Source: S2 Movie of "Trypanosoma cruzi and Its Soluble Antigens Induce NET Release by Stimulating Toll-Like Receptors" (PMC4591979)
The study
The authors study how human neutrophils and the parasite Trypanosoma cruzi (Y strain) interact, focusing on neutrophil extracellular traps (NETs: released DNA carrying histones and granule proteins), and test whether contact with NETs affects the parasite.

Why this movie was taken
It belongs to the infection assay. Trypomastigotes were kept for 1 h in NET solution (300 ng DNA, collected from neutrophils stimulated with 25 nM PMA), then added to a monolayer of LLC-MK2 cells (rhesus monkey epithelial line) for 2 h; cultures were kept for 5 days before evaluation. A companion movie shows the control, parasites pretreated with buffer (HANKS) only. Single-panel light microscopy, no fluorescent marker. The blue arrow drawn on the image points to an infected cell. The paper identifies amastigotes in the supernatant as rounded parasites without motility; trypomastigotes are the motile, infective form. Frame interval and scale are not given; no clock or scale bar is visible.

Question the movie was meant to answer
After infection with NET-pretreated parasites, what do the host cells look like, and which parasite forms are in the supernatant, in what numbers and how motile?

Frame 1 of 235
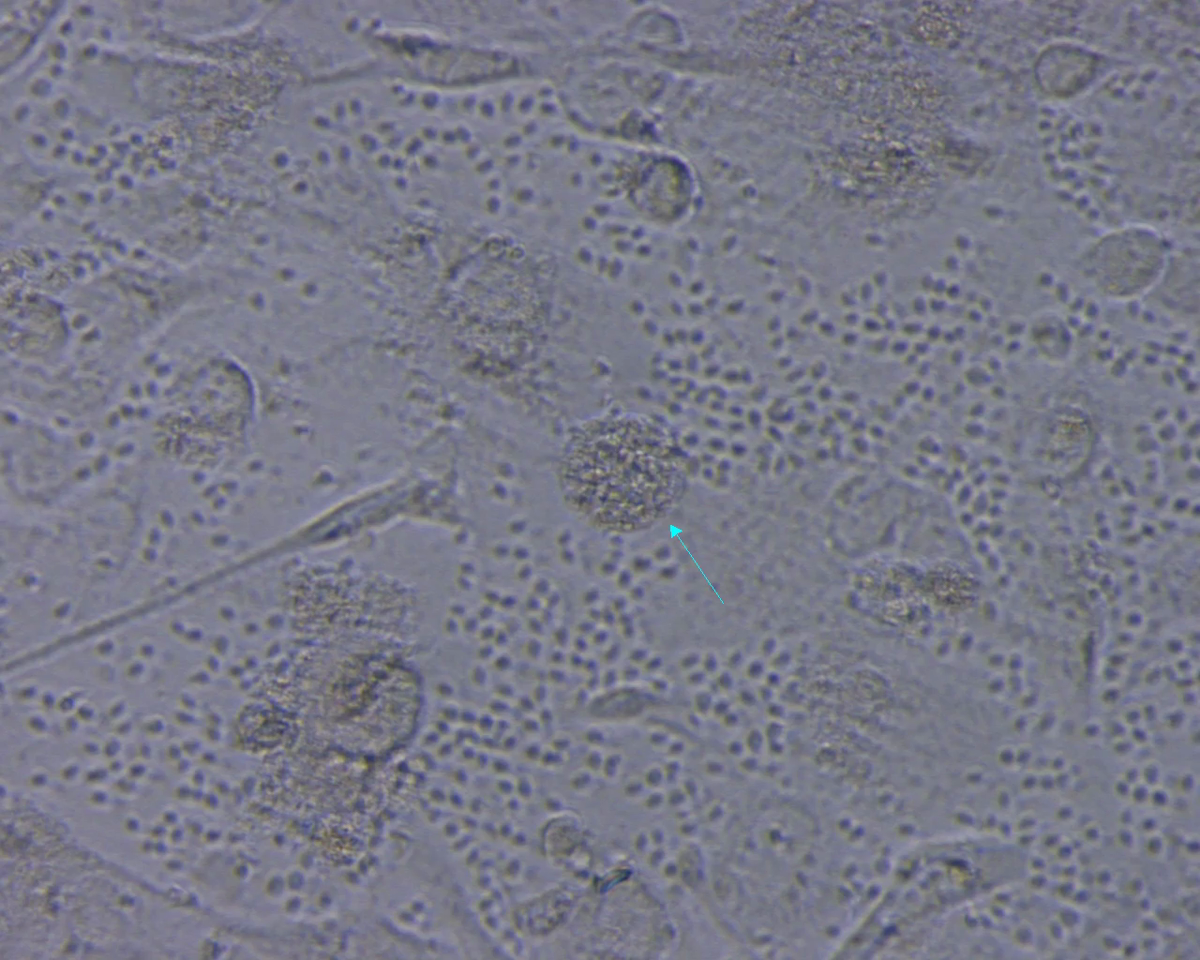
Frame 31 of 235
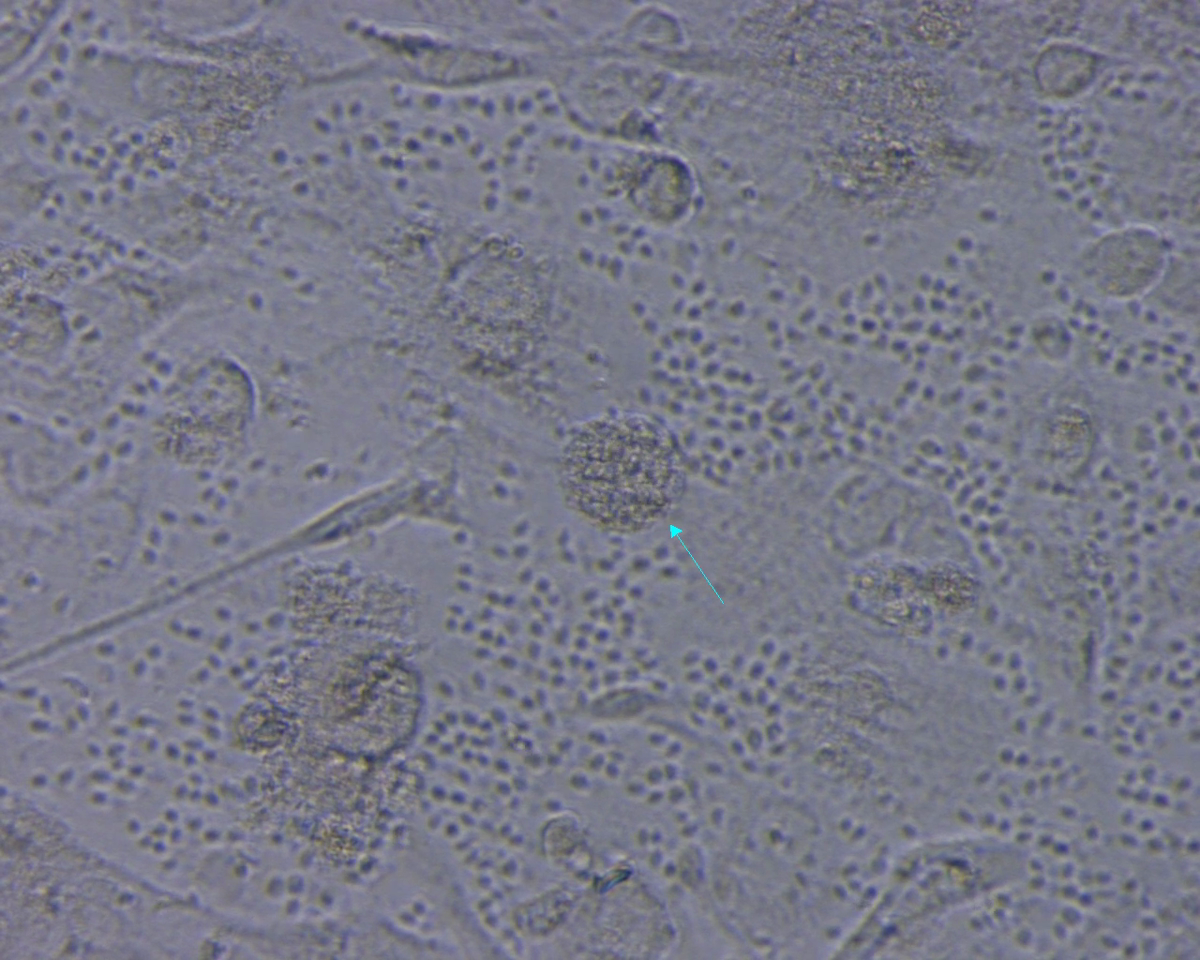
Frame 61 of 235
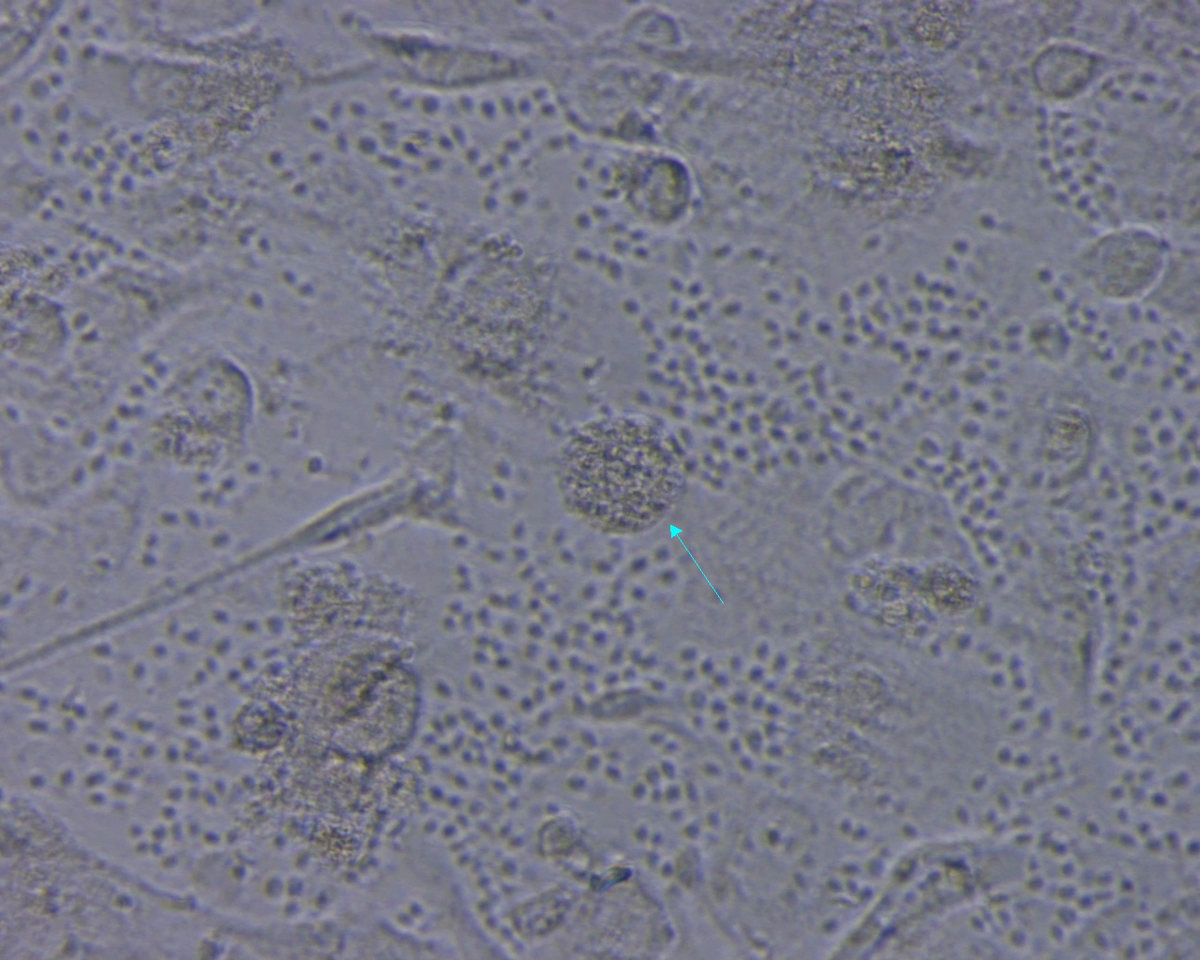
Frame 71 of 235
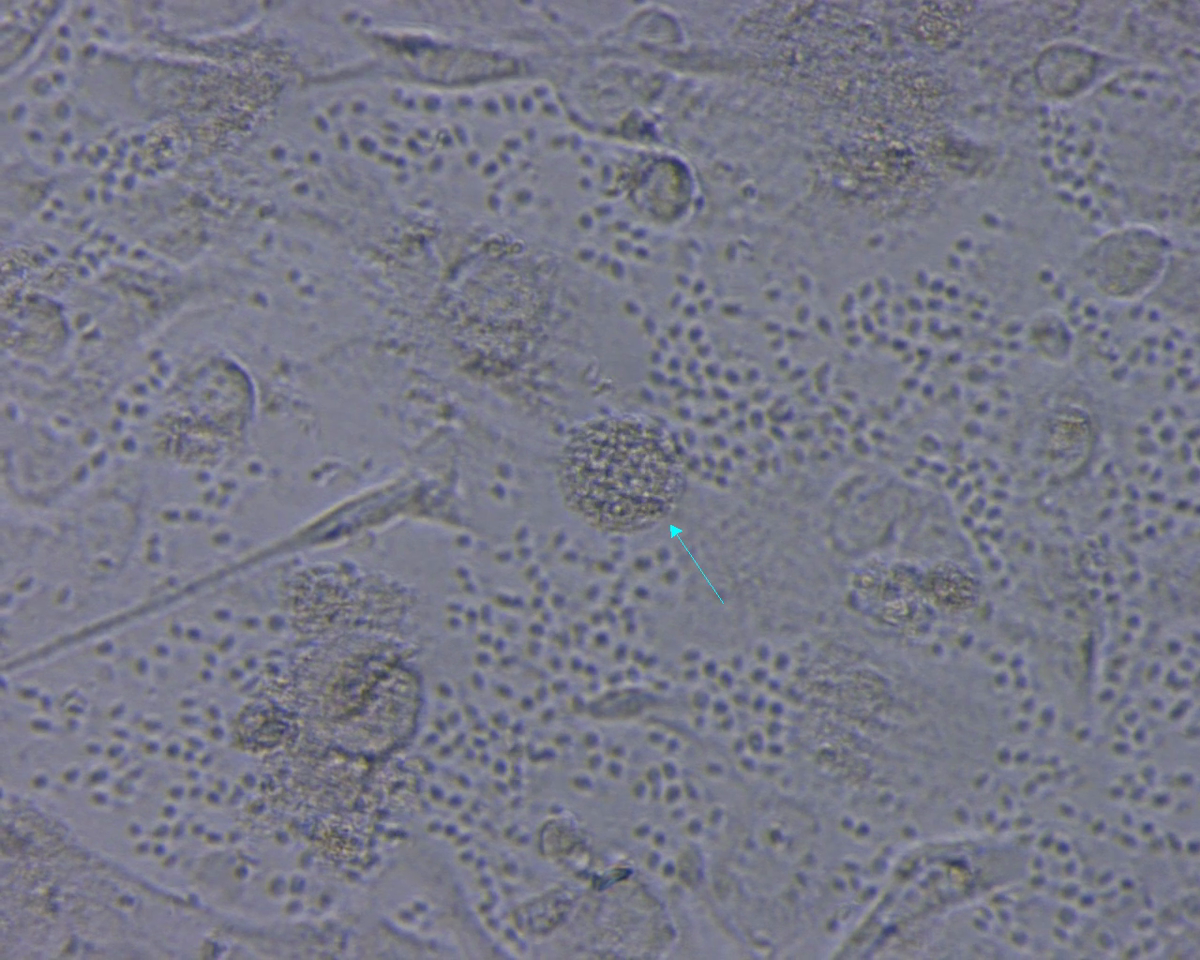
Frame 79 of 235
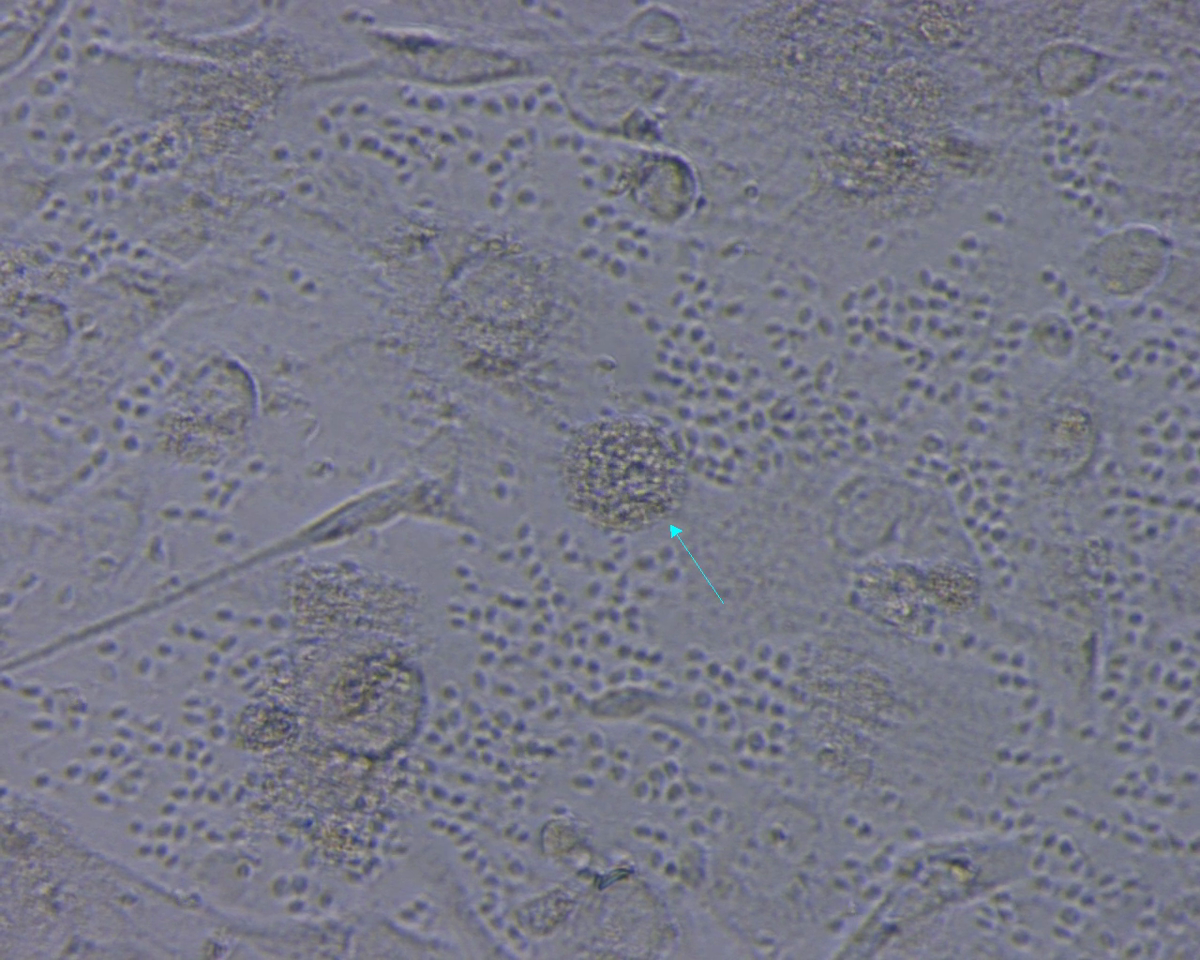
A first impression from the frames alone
Parasites inside the packed cell seem active while the free population is almost entirely still. Seen: the arrowed cell's granules change pattern throughout the movie within a closed outline, while hundreds of rounded bodies around it keep their arrangement. Established: in the usual cycle, motile trypomastigotes fill the cell before rupture and are then released. If cells like this one had supplied the free population, many more free swimmers would be expected. Inference: the still bodies may come from earlier ruptures that released unconverted amastigotes, from trypomastigotes that rounded up outside cells, or from parasites still lying in thin host cells. Alternatively, the released swimmers may have left the focal plane. The movie does not separate these routes, and each implies a different action of NETs.

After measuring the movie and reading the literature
Lively parasites inside, still parasites outside
In one culture infected with parasites that had touched neutrophil DNA traps, a single swollen host cell seethes as vigorously as free swimmers, while the hundreds of round parasites around it barely move and only about 16 swimming spots are seen.

What cannot be tested comes first: no packed cell bursts on film, no stage marker is present, and the frame interval is unknown. The origin of the still parasites, and any role of NETs, remain open.

Trypanosoma cruzi multiplies in host cells as round amastigotes, converts to swimming trypomastigotes, and leaves when the cell bursts. The first reader saw that in a culture infected with NET-treated parasites one swollen cell seethes while its surroundings lie still.

The pixels bear this out, for one cell. Of 14 cell-like or granular regions measured in the NET field, only the arrowed cell is active: residual 5.7-5.9 against 0.30-0.88 for the other 13, in both steady stretches. Its activity equals that of free swimmers, and several of those viewed closely are elongated and bending. Motile trypomastigotes are the likely contents, although amastigote flagella also beat.

Outside, hundreds of round bodies jiggle by a pixel or two, and 14-16 swimmer foci are found. The same detector finds 129-148 in the HANKS field, where 3 of 3 arrowed packed cells are also active. Active packed cells are thus ordinary; the free population is what differs.

The mismatch need not be a paradox. Late cells are known to hold motile trypomastigotes and sometimes release amastigotes too, and extracellular amastigotes also come from premature release or from released trypomastigotes that round up. The filmed cell has not burst, so it did not supply the bodies around it. Separate cohorts is the simplest account.

Several results cut against certainty. Neighbouring bodies move together slightly more than chance (0.11, null up to 0.07), so some could still lie in thin cells or share fluid drift. A focus excursion revealed no extra swimmers, but its range is unknown, and the paper's trypomastigote count falls less than the foci do. Some of the 13 still regions might be infected cells that have not converted; that would fit impaired conversion rather than a later block.

The source paper already reports few trypomastigotes and many still amastigotes after NET treatment and cites this movie; Fig 4B shows these same fields. S1 Fig shows neutrophils only. In what I read, motion inside the packed cell is not discussed. A similar supernatant was described for trans-sialidase mutants. What is left as new is small: conversion was probably possible in at least one infected cell of this NET culture. Filming packed cells through rupture in both conditions would decide what they release.

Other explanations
1. Swimmers out of the plane: about 0.2. For: the paper's supernatant counts fall only from about 450 to 170 (Fig 4A, read from the plot), less than the roughly 9-fold difference in foci here, so one field may overstate the lack. Against: a focus excursion revealed no more foci (14-15 in frames 86-108 vs 16). Its range and direction are unknown, so this is a weak test.
2. Bodies still inside thin host cells: about 0.15. For: neighbours' displacements correlate 0.11, above a shuffled null of -0.06 to 0.07, so they are not fully independent; bodies also lie in patches. Against: the correlation is small and HANKS is higher (0.25, null to 0.09), and shared fluid drift would give the same. Not decided.
3. Noise, focus or compression making the packed cell look active: below 0.02; 13 of 13 other regions in the same frames stay still.
4. Amastigote flagellar beating or Brownian jostling in the packed cell: about 0.1. Beating averages 0.7 Hz (PMC10128032) but cannot be compared without a frame interval. Against: activity equals that of free swimmers.
5. Still bodies dead: not testable; Fig 3C tests input parasites after 1 h only.
These rivals overlap, so the figures do not sum to one.

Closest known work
Nearest: PMC8262949 (opened, passages): late infected Vero cells hold highly motile trypomastigotes; 80 egress events, always some trypomastigotes, sometimes amastigotes and intermediates. Same: active packed cell, mixed release. Differs: no NETs. What is left as new is only the side-by-side measurement in a NET culture.
PMC8787462 (opened, passages): trans-sialidase mutants in LLC-MK2 cells, 50-70% fewer trypomastigotes and rounded forms in supernatant; impaired conversion or early rupture suggested. Same supernatant picture; differs because here one cell has motile contents.
PMC3525110 (opened, passages) and PMC6036244 (opened, abstract passage): the two origins of extracellular amastigotes.
PMC7112235 (opened, passages): amastigotes and trypomastigotes coexist in one cell.
PMC10128032 (opened, passages): amastigote flagella beat.
PMC4591979 (source): the supernatant effect itself.

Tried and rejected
Drift, focus and compression do not explain the signal. Misplaced reference regions in checks were found and redone. The earlier statement that neighbouring bodies move almost independently was weakened: the correlation is small but above the null. At a lower threshold (2) the NET focus count reaches 39 in one window (frames 126-137), because jiggling settled bodies cross it; the claim uses threshold 3. HANKS residuals near frames 160-172 rise in all arrowed cells with larger whole-frame differences and were discounted. Body counts are unsafe as a census. No NET-HANKS difference in packed-cell vigour is claimed: the NET cell (about 5.8) exceeds the three arrowed HANKS cells (1.4-3.9) but one small HANKS cluster is higher (8.4).

